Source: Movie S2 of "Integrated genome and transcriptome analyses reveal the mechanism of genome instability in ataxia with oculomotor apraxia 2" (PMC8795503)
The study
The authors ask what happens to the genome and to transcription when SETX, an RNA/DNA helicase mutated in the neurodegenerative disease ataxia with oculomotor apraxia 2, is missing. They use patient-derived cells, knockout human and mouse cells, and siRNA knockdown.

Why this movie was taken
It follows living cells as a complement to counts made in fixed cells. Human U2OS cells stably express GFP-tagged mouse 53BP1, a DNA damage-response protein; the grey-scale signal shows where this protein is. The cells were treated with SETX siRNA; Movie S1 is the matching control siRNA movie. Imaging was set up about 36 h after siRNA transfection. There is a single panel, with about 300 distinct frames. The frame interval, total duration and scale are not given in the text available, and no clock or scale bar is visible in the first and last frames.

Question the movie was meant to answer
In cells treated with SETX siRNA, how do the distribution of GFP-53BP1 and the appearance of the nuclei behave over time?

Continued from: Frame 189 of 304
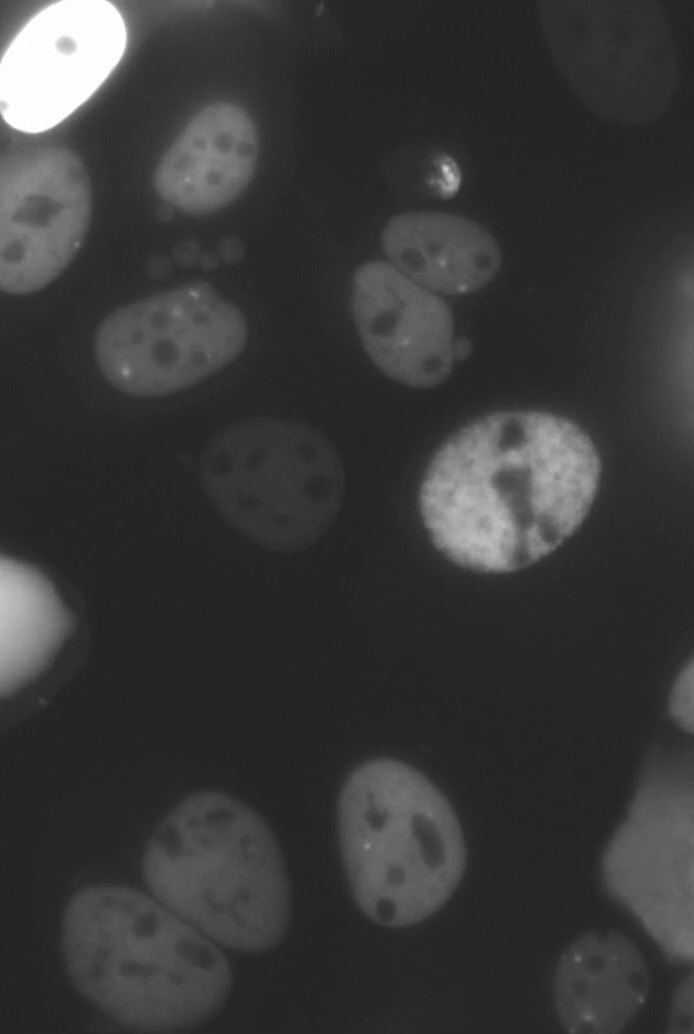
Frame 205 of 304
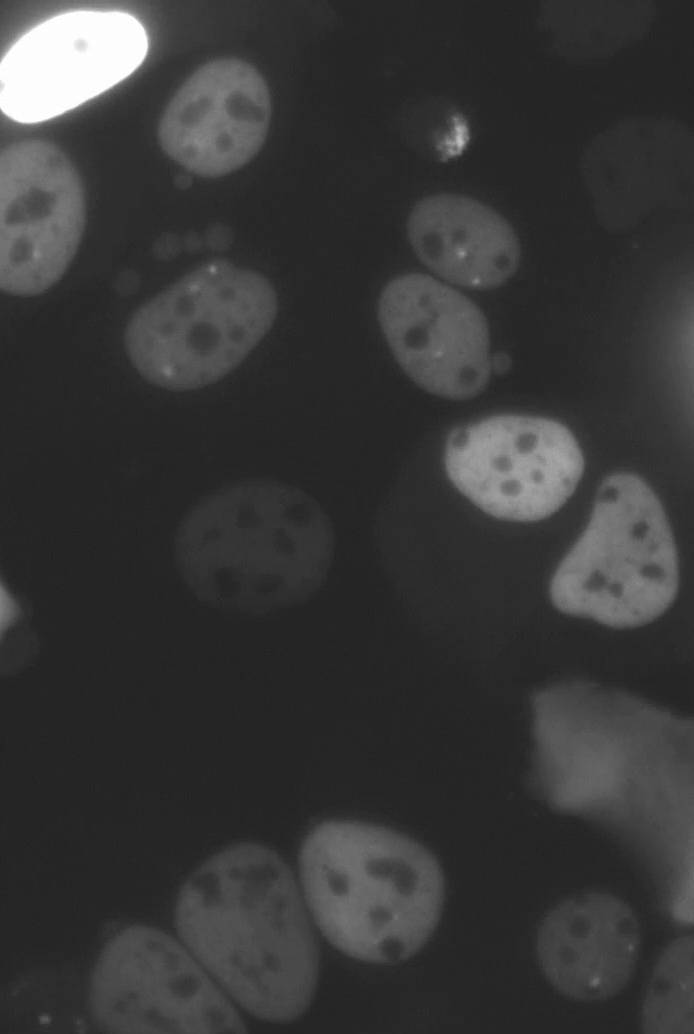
The large, strongly expressing nucleus was in prophase, as its granularity suggested, and its cell now divides quickly. By frame 192 its envelope has opened and 53BP1 spills into the cytoplasm. At 194 to 195 a dark, ragged band crosses the rounded cell, probably metaphase chromosomes excluding 53BP1; in other work, mitotic phosphorylation keeps 53BP1 off damaged chromatin [PMC6751209]. By 196 a gap separates two cells, each with a dark chromosome plate. By 198 to 200 both nuclei have nucleoli and are draining the cytoplasm of 53BP1 by import. One nucleus is round with a small bud-like protrusion, the other bent and then nearly triangular, but neither has obvious foci. Breakdown to separation takes about five frames, so mitosis here is prompt and orderly. The absence of marks may be real, or strong diffuse signal may hide small foci.

The very dim nucleus at the upper right also divides: it turns granular around frame 195, blurs, and is replaced by two faint nuclei by about 201.

The dim sisters of the earlier division both remain in interphase with few foci. In the smallest product of the abnormal division, the 53BP1 cluster fragments further, favouring degeneration. Its larger companions keep several foci, and the newborn lower-right nucleus retains fewer.

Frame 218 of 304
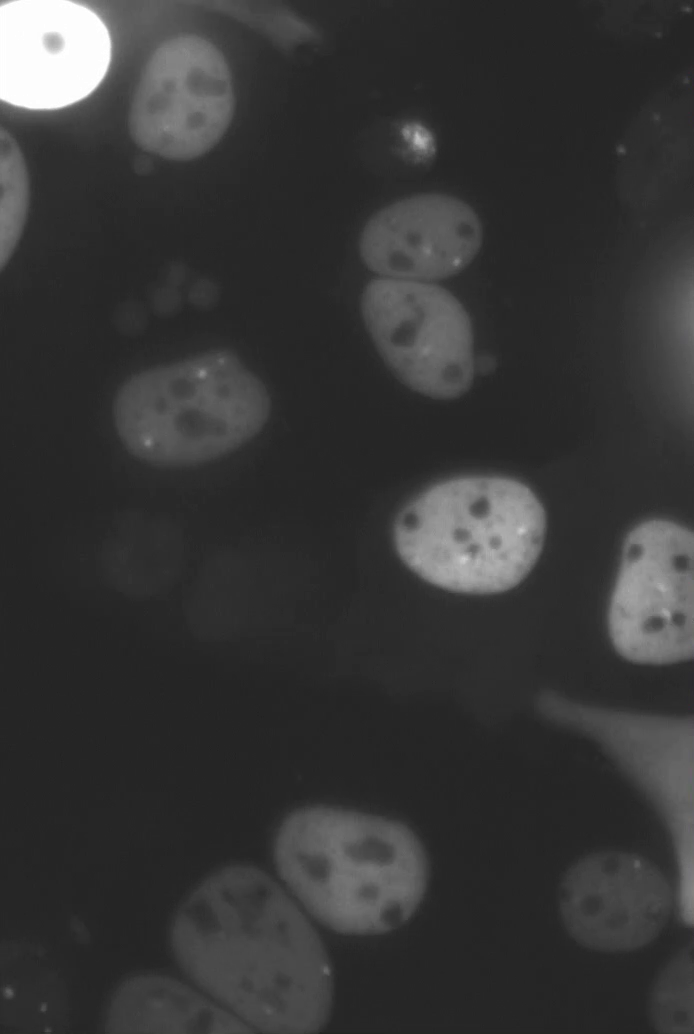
The dimmer of the two dim sister cells now divides, the first of the pair to do so, about 170 frames after the division that produced it. It completes a cycle despite the many foci it inherited, most of which it had cleared by frame 164. Its nucleoli are still visible at frame 209; by 211 its 53BP1 fills a smooth, larger disc, as after envelope breakdown, and by 217 the disc has become two faint bodies, still too dim to show clear nucleoli or foci. Its sister, the brightening daughter, stays in interphase beside the lower-left pair with almost no foci.

The large, strongly expressing cell's daughters, focus-free at frame 205, now mark damage. Faint specks appear by about 210, and by 214 clear 53BP1 foci sit near nucleoli in both, so their clean appearance was temporary. The delay after mitosis fits G1 bodies assembling once RNF168 signalling and 53BP1 docking resume. Bright foci also appear in the very dim nuclei at the upper right, further supporting a division there.

Foci therefore keep following division, but control cells may do the same. The newborn lower-right nucleus has nearly cleared its own, while the large oval cell's lower daughter keeps two clusters.

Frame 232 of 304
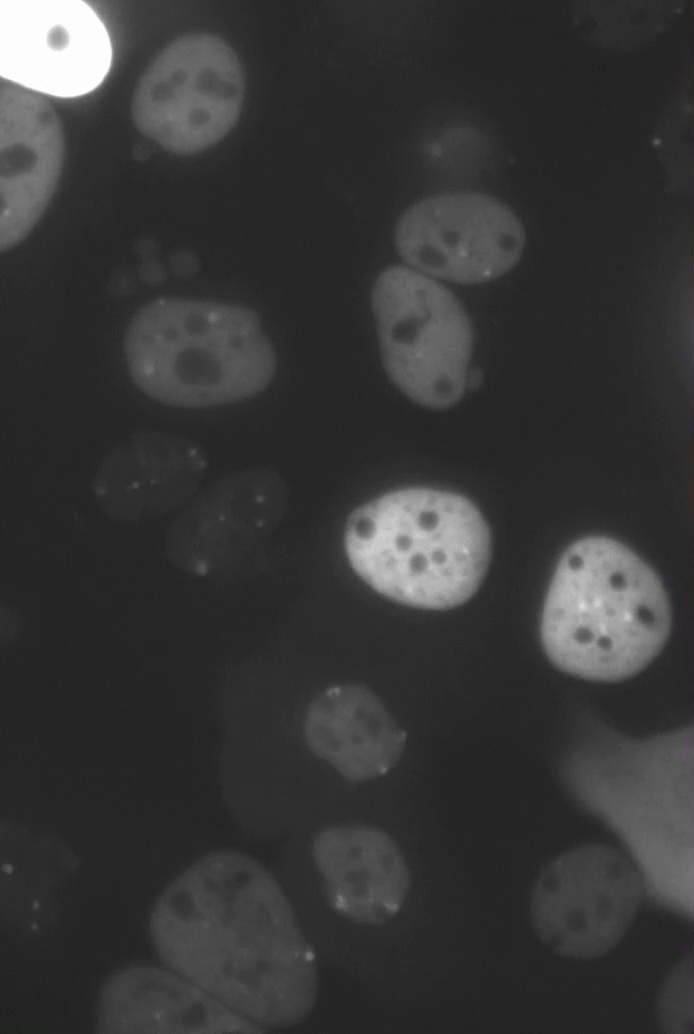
The brightening daughter of the early dim-cell division now divides fast, about 180 frames after its own birth and about ten frames after its dim sister. Its chromatin turns granular by frame 222 to 223, as in prophase. At 225 to 226 a dark bar crosses the rounded cell, probably metaphase chromosomes excluding 53BP1; two cells separate at 228, and by 230 two nuclei are re-forming, with foci already at their edges. This cell inherited many foci and had cleared nearly all of them, so early damage did not prevent another cycle. A mother without obvious foci can thus hand on DNA that recruits 53BP1 after mitosis, either under-replicated or damaged during division.

The faint bodies left by the dim sister are confirmed as daughter nuclei: specks appear by 221 to 225 and become several foci each by 232. The bright cell's daughters diverge, one thinning its foci while the other keeps them near nucleoli. The lower-left pair stays undivided, though one nucleus holds a bright rim focus.

In the smallest product of the abnormal division, the 53BP1 cluster breaks between 226 and 230 into a few small bodies inside a dim, blurred haze. That resembles chromatin fragmenting in a dying cell more than mitosis. Its two larger companions stay in interphase.

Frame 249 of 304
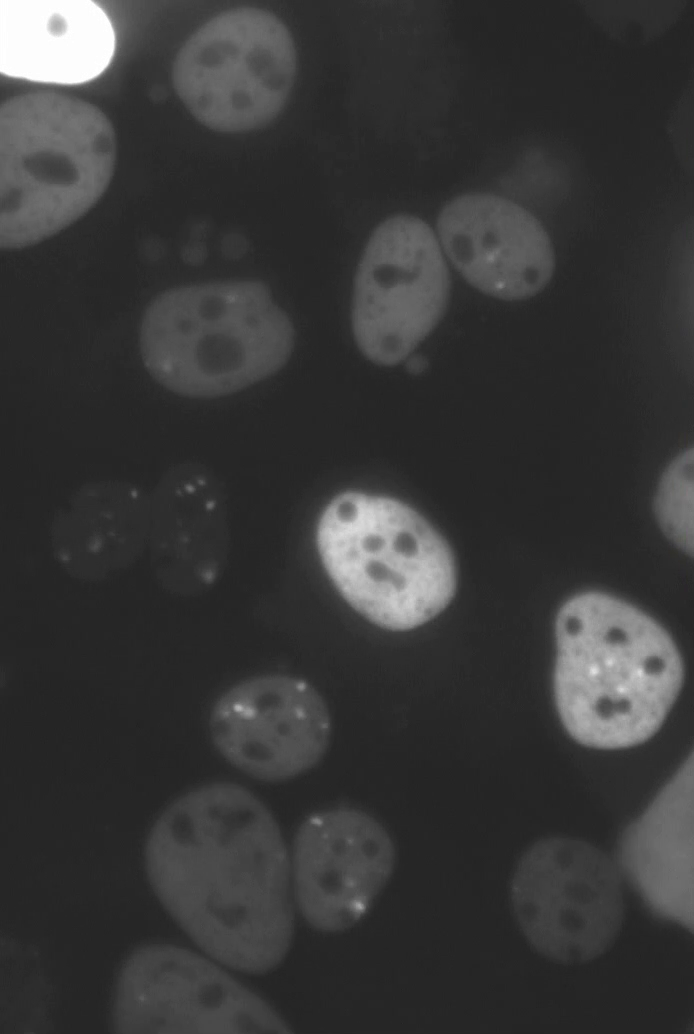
The newest daughters, born to the brightening cell that had nearly cleared its foci, enter G1 with growing damage marks. Their nuclei expand and their nucleoli sharpen while the faint cytoplasmic 53BP1 around them fades, consistent with import. The few rim foci of frame 232 become several per nucleus, including a bright group beside a nucleolus in the upper one by 246 to 249. The dim sister's daughters also brighten their foci, one reaching about ten, again consistent with G1 bodies maturing. Both branches of the early dim-cell lineage therefore mark damage again in the next generation.

The strongly expressing cell's daughters diverge further. One is nearly clear of foci, while the other keeps three or four near its centre, so damage resolves at different rates even in sisters. In each, two neighbouring nucleoli touch and appear to merge by 249, as liquid-like nucleoli commonly do in G1.

The smallest product of the abnormal division shows a few 53BP1 lumps around frames 236 to 240, then fades to haze without visible daughters. This favours degeneration over mitosis, though it may be leaving focus. Its two larger companions stay intact, one with foci and the other with its bud.

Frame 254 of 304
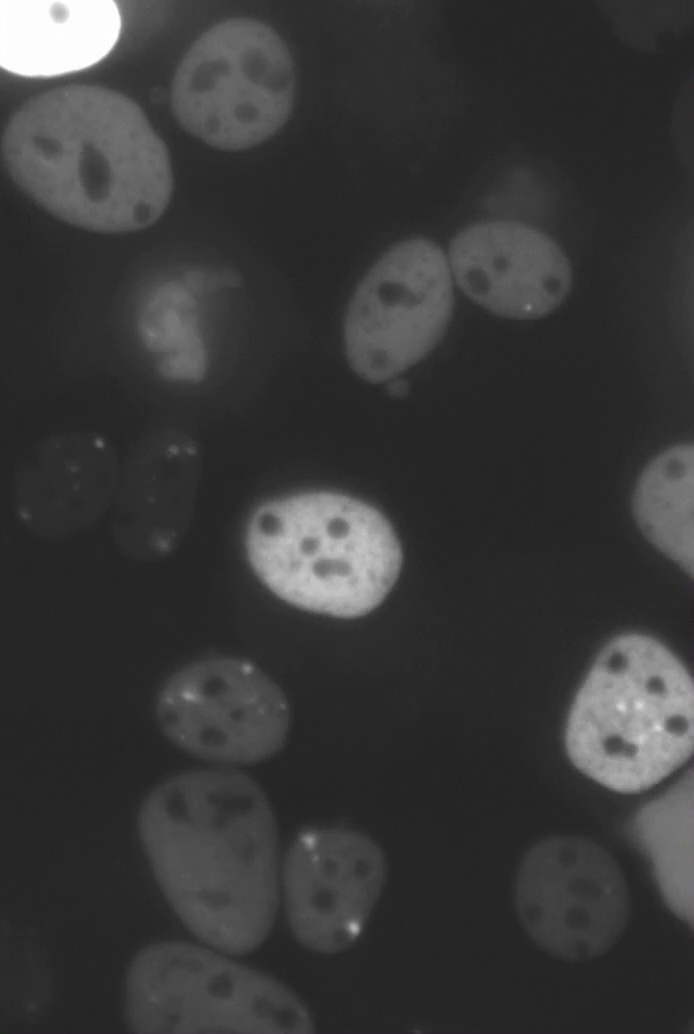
The large oval cell's lower daughter, in interphase since about frame 145 and never fully clear of 53BP1 foci, suddenly collapses. Its nucleus contracts by frame 252 with nucleoli still visible, folds into a two-lobed mass at 253, and is a crumpled, brighter body in faint haze at 254. 53BP1 never spreads into the smooth disc seen before the other mitoses, so apoptotic shrinkage is more likely, although abrupt rounding or detachment could also fold a nucleus. Only a few small foci remained beforehand, so damage is a possible cause, not a demonstrated one.

The round, focus-free bodies are drawn in with this nucleus, suggesting that they share its cytoplasm. This fits micronuclei from the earlier division, though without a DNA marker they could be cytoplasmic bodies.

Of the abnormal division's two larger products, the focus-bearing nucleus loses its central foci, keeping one near its rim, probably through repair. The newer daughters largely retain theirs.

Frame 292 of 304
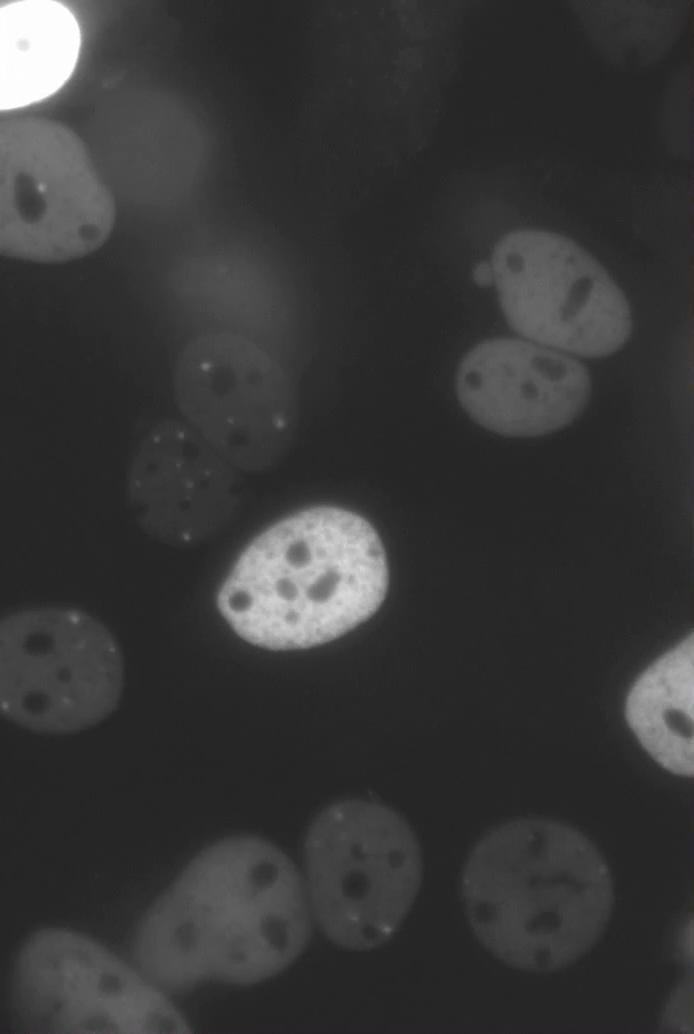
The surviving upper daughter of the large oval cell enters mitosis, about 155 frames after its birth. Its chromatin turns granular by frames 286 to 287, as in prophase, and from 288 53BP1 fills a smooth, wider disc without nucleoli, consistent with envelope breakdown; at 292 the disc is still undivided. Its sister, which crumpled at frame 254, rounds into a blurred haze and stays so, far longer than the prompt divisions here. With no daughters or fragments visible, my apoptosis reading is less secure: death, detachment and prolonged mitotic arrest all fit.

The abnormal division's two larger nuclei turn together with their bud and lose their remaining obvious foci. Their coordinated movement supports one binucleate cell, and the fading marks suggest repair.

The brightening cell's two daughters, beside the lower-left pair, expand as their foci shrink and dim, as expected if G1 bodies resolve. The dim sister's daughters also enlarge but keep theirs, so clearance remains uneven. The lower-left pair itself never divides. The large upper-left nucleus gains a few foci around frame 260 without dividing, later keeping one beside a nucleolus, so new lesions probably also arise in interphase.

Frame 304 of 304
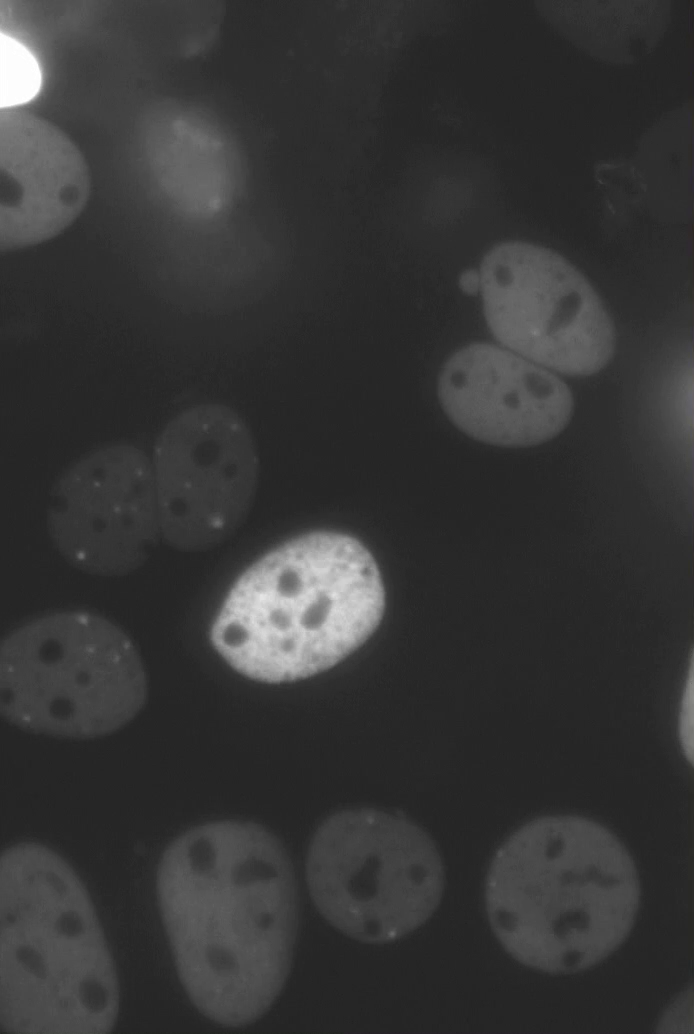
The cell that entered mitosis just before frame 292 does not split in the usual time. Its disc stays rounded and blurred until about 298, ten frames after envelope breakdown, whereas clear divisions here took about three to six. At 299 blebs bulge from one side, by 300 the body shrinks, and from 301 to 304 53BP1 concentrates into bright, lumpy patches within a single compact mass. No cleavage or second body appears. Slipping out of mitosis without dividing, with an irregular nucleus re-forming, would fit, and so would collapse and death; two overlapping daughters are less likely but not excluded so far out of focus. Its long-rounded sister stays a haze, so no productive division is seen.

In interphase cells, the upper-left nucleus's focus beside its nucleolus fades, consistent with repair, while the bud-bearing nucleus gains one small focus, so clearance there was not lasting. Tiny specks line the rim of the enlarging lower-right nucleus. The dim sister's daughters keep several foci, and the brightening cell's lower daughter loses most of its rim cluster as two nucleoli merge.

The movie ends with division, reversible damage marking and occasional nuclear abnormality side by side; attributing them to SETX loss needs Movie S1.

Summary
53BP1 roams the nucleoplasm and docks on chromatin marked around DNA breaks, so each focus reports a damage site. It leaves as lesions resolve, is kept off damaged chromatin in mitosis [PMC6751209] and can dock again in G1. At frame 1 several interphase nuclei hold a few foci, which then come and go independently. A dim cell divides at frame 46, and both daughters show many foci by frame 70, probably G1 bodies on inherited lesions. They largely clear these, then divide around frames 217 and 228, when foci return in their daughters. An unrelated, strongly expressing cell divides at frame 196; its daughters mark damage by 214. Another cell stays in mitosis for about 30 frames (28–59) and cleaves unequally into two misshapen, focus-bearing nuclei with a bud, plus a third, tiny nucleus. The tiny one degenerates by about frame 249, while the larger two survive and mostly clear their foci. Other completed divisions take about three to ten frames. Two sisters collapse at frame 170, soon after division. A later daughter collapses at 254, and its sister rounds at 288 without splitting by 304.

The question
Partly answered. After SETX siRNA, GFP-53BP1 is not static: foci form in interphase, appear repeatedly after division (frames 70, 145, 214, 232) and fade at different rates, even between sisters. Most nuclei remain oval, but one abnormal division gives misshapen nuclei and a persistent bud (frames 62–304), and small round bodies follow another (frames 145–254). The control, Movie S1, warns against reading foci or odd shapes alone as effects of SETX loss: its daughters also gain 53BP1 foci, and several of its nuclei are kidney-shaped or bilobed. What S1 did not show was a long mitosis or a collapse; its seven clear divisions all split within about ten frames. With one small field per condition this is suggestive, not a measured difference. More cells, proof of knockdown and a DNA marker are needed; other work does report micronuclei in Senataxin-deficient cells [PMC11335261].

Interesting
1. The two larger products of the abnormal division show no division from frame 62 to 304, whereas the dim daughters completed a cycle in about 170–180 frames. Prolonged mitosis can arrest progeny through 53BP1, USP28 and p53 [PMC4946878]; extra chromosomes or damage could also act. Moderately sure of the non-division, unsure of the cause, since the lower-left pair also never divides. Test with p21 and FUCCI reporters, with and without USP28.

2. Cycles may be slower here. Birth to next division took about 170–180 frames in the dim lineage, and a large-oval daughter took about 155 to enter mitosis, against about 115–130 for four control cells. This holds only if both movies share a frame interval, and few cells were followed. Low to moderate confidence. Test by timing many lineages with a PCNA reporter, with SETX rescue.

3. The brightening daughter clears nearly all its foci well before mitosis, yet its own daughters show them almost at once (frames 230–232), suggesting under-replicated DNA or mitotic breakage. Fairly sure of the pattern, though faint foci may have been missed. Test with mitotic EdU and FANCD2 staining, which other work links to mitotic rescue in SETX-deficient cells [PMC9772326].

